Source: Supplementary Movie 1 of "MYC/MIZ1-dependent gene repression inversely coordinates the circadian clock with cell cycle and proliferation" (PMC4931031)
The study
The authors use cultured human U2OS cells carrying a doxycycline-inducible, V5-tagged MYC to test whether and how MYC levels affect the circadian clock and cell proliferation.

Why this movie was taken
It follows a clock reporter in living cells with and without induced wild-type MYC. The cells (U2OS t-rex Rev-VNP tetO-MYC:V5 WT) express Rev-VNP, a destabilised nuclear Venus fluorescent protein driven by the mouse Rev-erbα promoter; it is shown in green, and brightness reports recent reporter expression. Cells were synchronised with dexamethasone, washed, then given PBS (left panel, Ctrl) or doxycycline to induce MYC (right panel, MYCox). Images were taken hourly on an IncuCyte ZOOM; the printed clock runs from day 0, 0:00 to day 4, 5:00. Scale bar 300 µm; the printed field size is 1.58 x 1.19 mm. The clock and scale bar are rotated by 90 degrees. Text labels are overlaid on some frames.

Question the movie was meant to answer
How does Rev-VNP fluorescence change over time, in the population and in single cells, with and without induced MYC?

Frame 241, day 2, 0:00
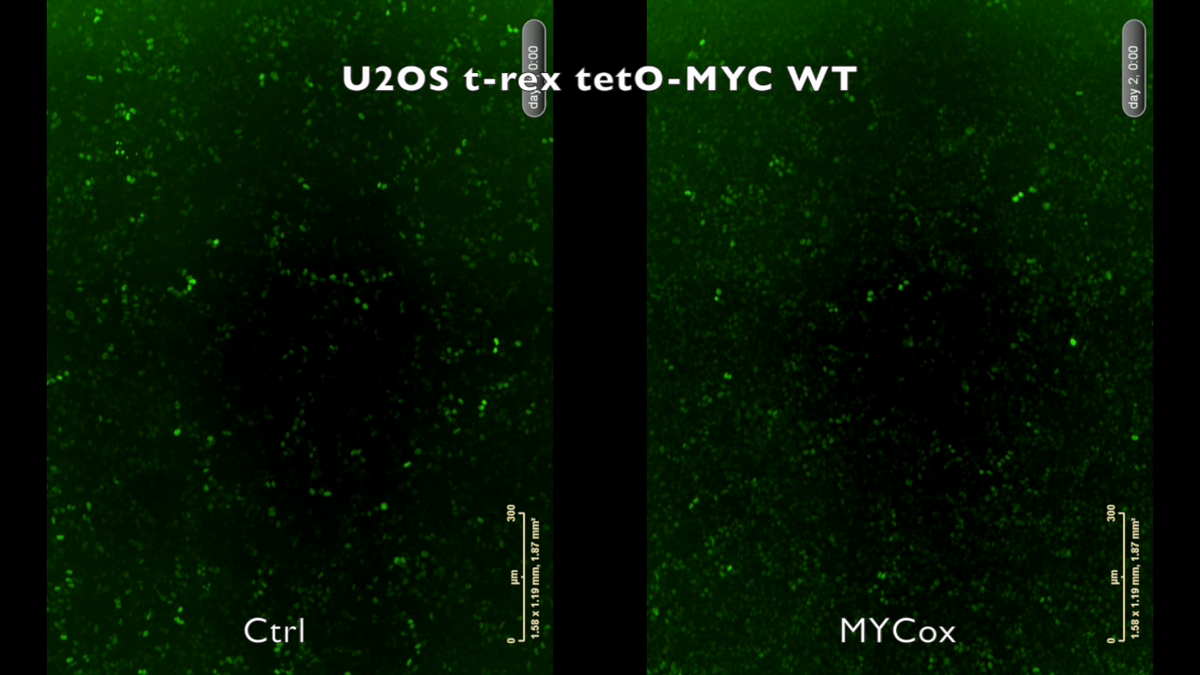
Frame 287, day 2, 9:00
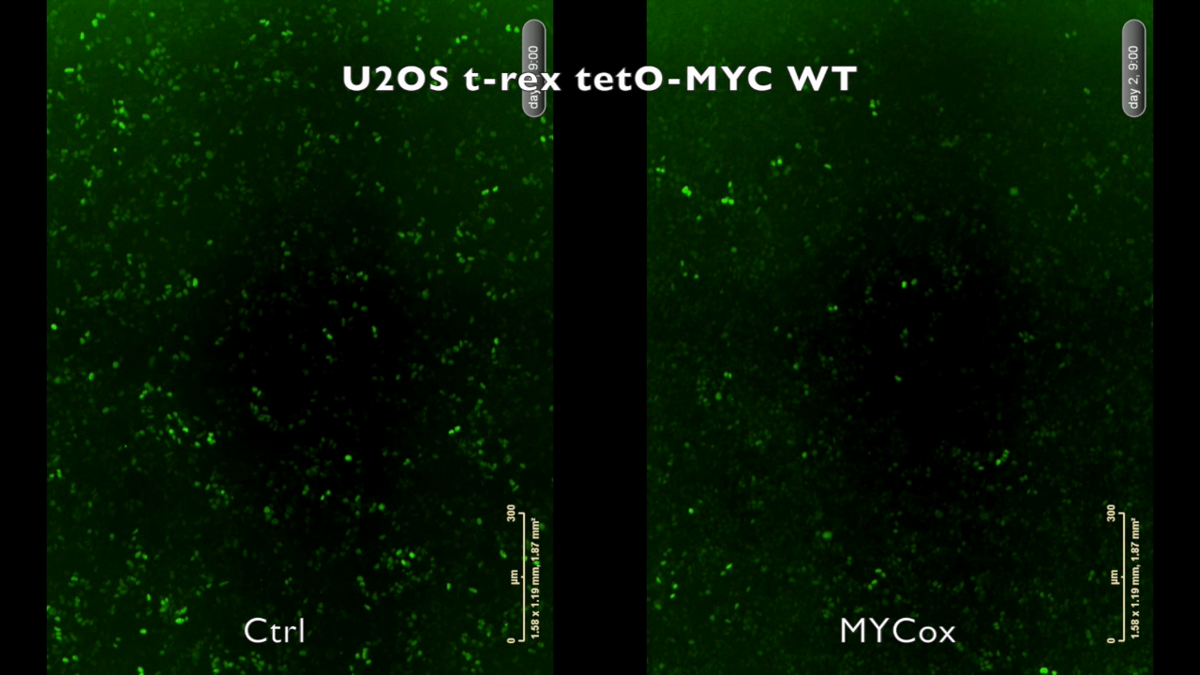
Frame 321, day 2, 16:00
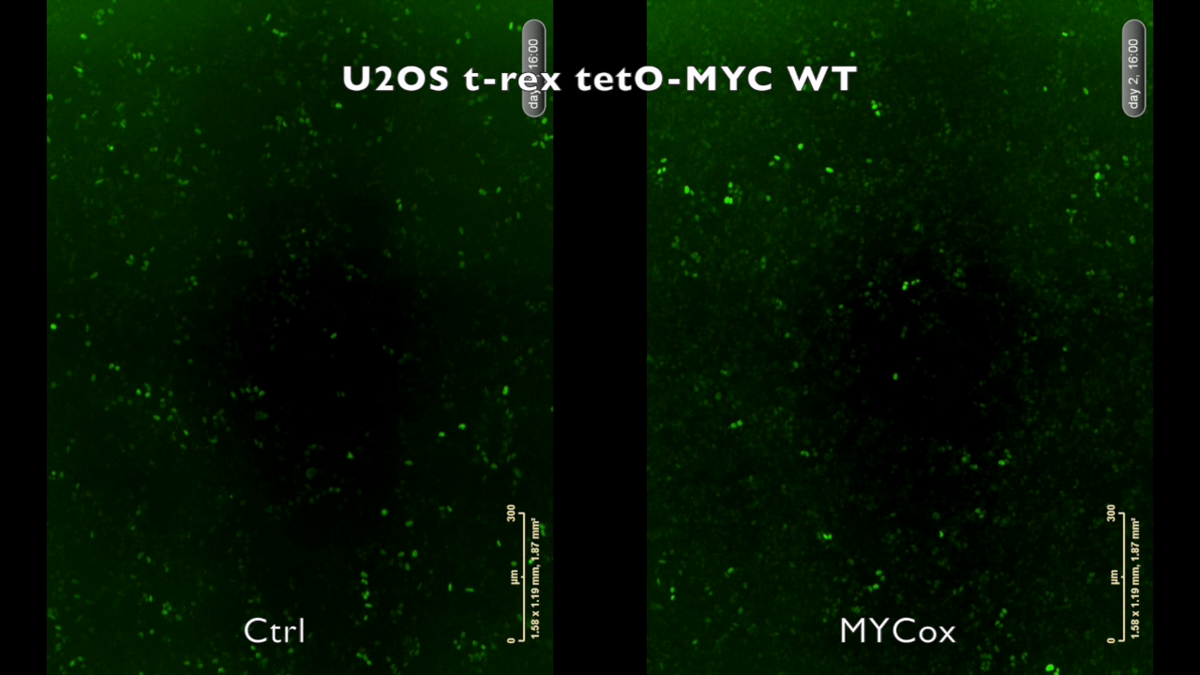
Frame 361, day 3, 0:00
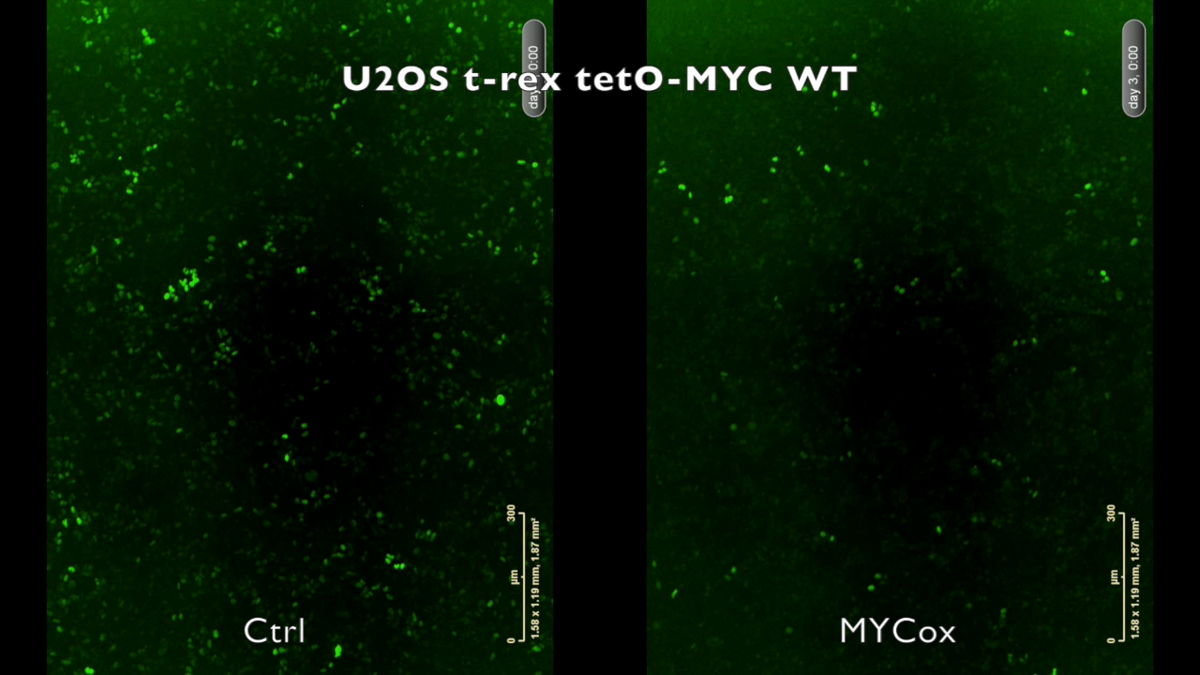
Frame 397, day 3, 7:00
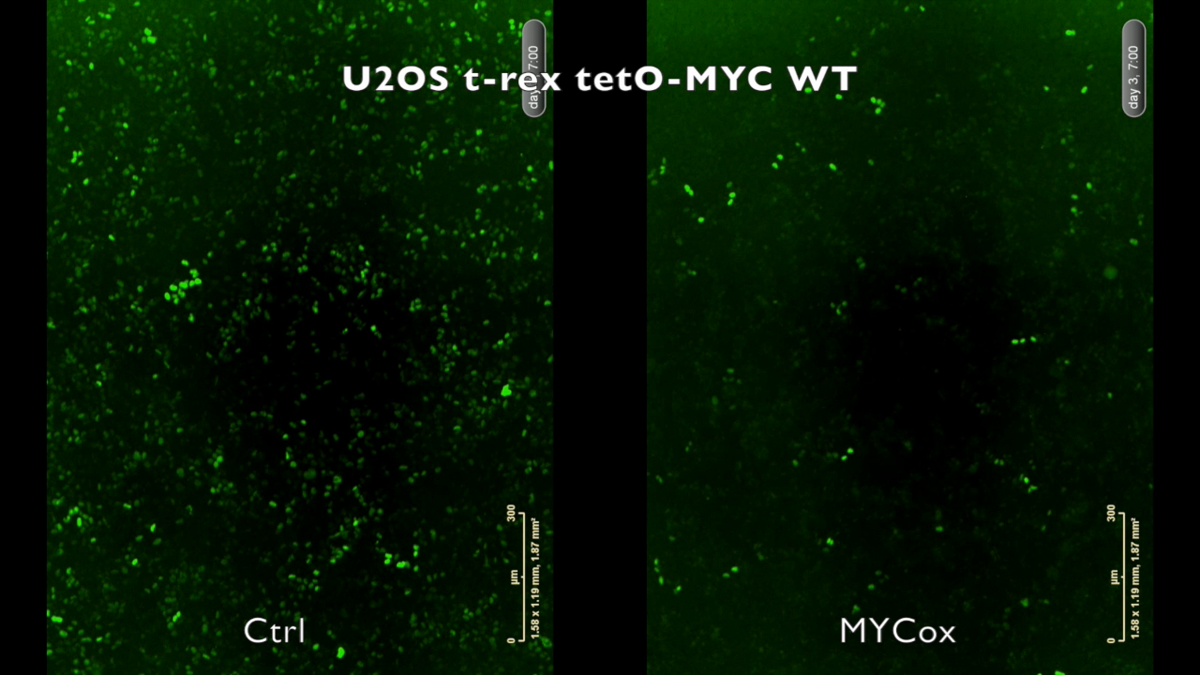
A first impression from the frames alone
A phase-leading control cluster seems to descend from a few cells already bright one cycle earlier, and its lead may grow. Seen: a small bright group lies at about the same place at 46-49 h, dims near 64 h, returns as a larger early cluster by 70 h, and is larger still by 95-101 h. The notes estimate its lead at about 2 h near 66 h and 4-5 h near 90 h. Inference: a growing lead suggests a heritably shorter period as well as an inherited phase. High reporter expression would also cross the visible threshold sooner and mimic a lead, especially when the population trough becomes shallow.

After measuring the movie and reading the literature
Bright cell family, but no proven faster clock
One small group of unusually bright control cells, whose brightest member can be followed through one division, runs about one to three hours early by normalised timing, which is within the normal spread between small patches of cells, so a faster inherited clock is not shown.

What could not be tested comes first. Cell-by-cell phase needs nuclei followed through the dim trough; only two cluster nuclei could be linked in the second cycle, and the movie ends before a third peak. The phase evidence is one cluster, as a patch average.

The cluster is real. Two nuclei brighten at 43-47 h and join an arc of about eleven by 52 h. The brightest rounds at 61 h, becomes a pair, and that pair leads the next rise at 65-68 h in the same place. One division is seen. The ancestry of the other nine or so nuclei is not.

Its distinctive feature is brightness. The second peak is about five times the typical patch and above all 286 compared. Detected nuclei rise from 11 to 18 while median brightness at least doubles.

Its timing is not distinctive. Against 72 non-overlapping patches the cluster leads by 1.2, 1.0 and 2.1 h (rise, fall, trough) and one cycle later by 2.4, 1.5 and 4.5 h. The first reader's growing lead is the trough figure. Midpoints shrink the growth to 0.5-1.2 h, matched by 25-39% of patches. Nine of 72 patches also lead at all six markers, and 11% have as large a mean lead. Intervals are short, but at the 19th-34th percentile. A shorter period is neither shown nor excluded.

Why troughs read larger is partly understood. In other patches an early third trough accompanies growth towards movie end, and this predicts most of the cluster's value. Yet only four of 72 patches grow as it does, and none leads at the trough by 4.5 h. Two explanations I favoured failed: masking the apparently dividing bright spot leaves the trough lead unchanged, and simulated display clipping shifts medians by at most half an hour. Simple growth of the trace explains only part. Also against my reading, the lead increases in both halves of the cluster; but the left half had no lead in the first rise, which does not fit one phase shared from the start.

In the two other movies bright patches persist in four of four panels, yet the brightest consistently gain a lead in none, and mostly lag or are mixed in three.

All the paper's Rev-VNP plots are population traces or object measures. Heritable brightness and period in U2OS clones is published, with brighter clones running slower. What remains is one bright lineage, seen directly, with a modest lead that may be chance.

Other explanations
1. Heritably shorter period, about 15%. For: all interval measures are shorter than median by 1.0-2.3 h; lead grows in both halves of the cluster. Against: 19th-34th percentile, two cycles, one cluster picked because it stood out.
2. Inherited or local early phase with ordinary period, about 35%, compatible with the best explanation. For: six leads of the same sign; weak phase persistence between cycles in non-overlapping patches (rho about 0.22, p 0.06-0.07). Against: 9 of 72 patches also lead six times; the left half did not lead in cycle 1 (rise -0.35, fall +0.1 h), which is against one phase shared by the whole group from the start.
3. Brightness crossing the visible threshold early. Can mislead the eye, but half-times are amplitude-independent and patch amplitude is unrelated to rise2 time (rho -0.04).
4. Display clipping. Tested: scaling patches 3-8 fold and clipping changes medians by at most 0.5 h; cluster leads remain 0.5-2.5 h at midpoints and 4.1-4.5 h at trough 3. Not the cause; if anything it enlarges the rise lead slightly.
5. Mitotic dip of the brightest spot setting trough 3. Tested and not supported: masking that spot leaves the right-half trough-3 lead at 5.1 h, against 5.3 h.
6. Division timing pulling the clock phase. Untested: one division seen and one apparent, 26 h apart.
7. Neighbouring unrelated cells. Excluded only for the brightest pair; open for the other members.
8. Drift or splice: none seen.

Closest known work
Nearest: PMC7425987 (opened). U2OS BMAL1-luc single-cell clones: period partly heritable, 23.5-27.5 h in the founding culture; parental average brightness predicts progeny brightness (R2 0.76). Same: cell line, inherited brightness and period variation. Differs: isolated clones and luciferase; brighter clones had longer periods (rho 0.65), opposite to the proposed bright-and-fast family. Left as new: only one bright lineage seen directly through one division in an intact synchronised culture.
PMC7289596 (opened): heritable period in mouse fibroblast clones; isolated clones, other species.
PMC4299496 (opened): NIH3T3 Rev-VNP cells divide on average 5 h before the reporter peak; same reporter, different cells, thousands of cycles.
PMC6418128 (abstract only): sister cells have correlated transcriptional activity; mouse stem cells, other reporters.

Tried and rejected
Mitotic-dip and clipping explanations: tested, not supported. Simple exponential growth: only part of the shift. Automated nuclear linking: too few cluster tracks in cycle 2. Harmonic period fits: unstable with window (cluster 24.6-26.4 h, panel 26.8-33.9 h). Overlapping-patch p values not used. Percentiles for 'rest' nuclei in a check include overlaid text and are not used. A check gave no output and was redone.

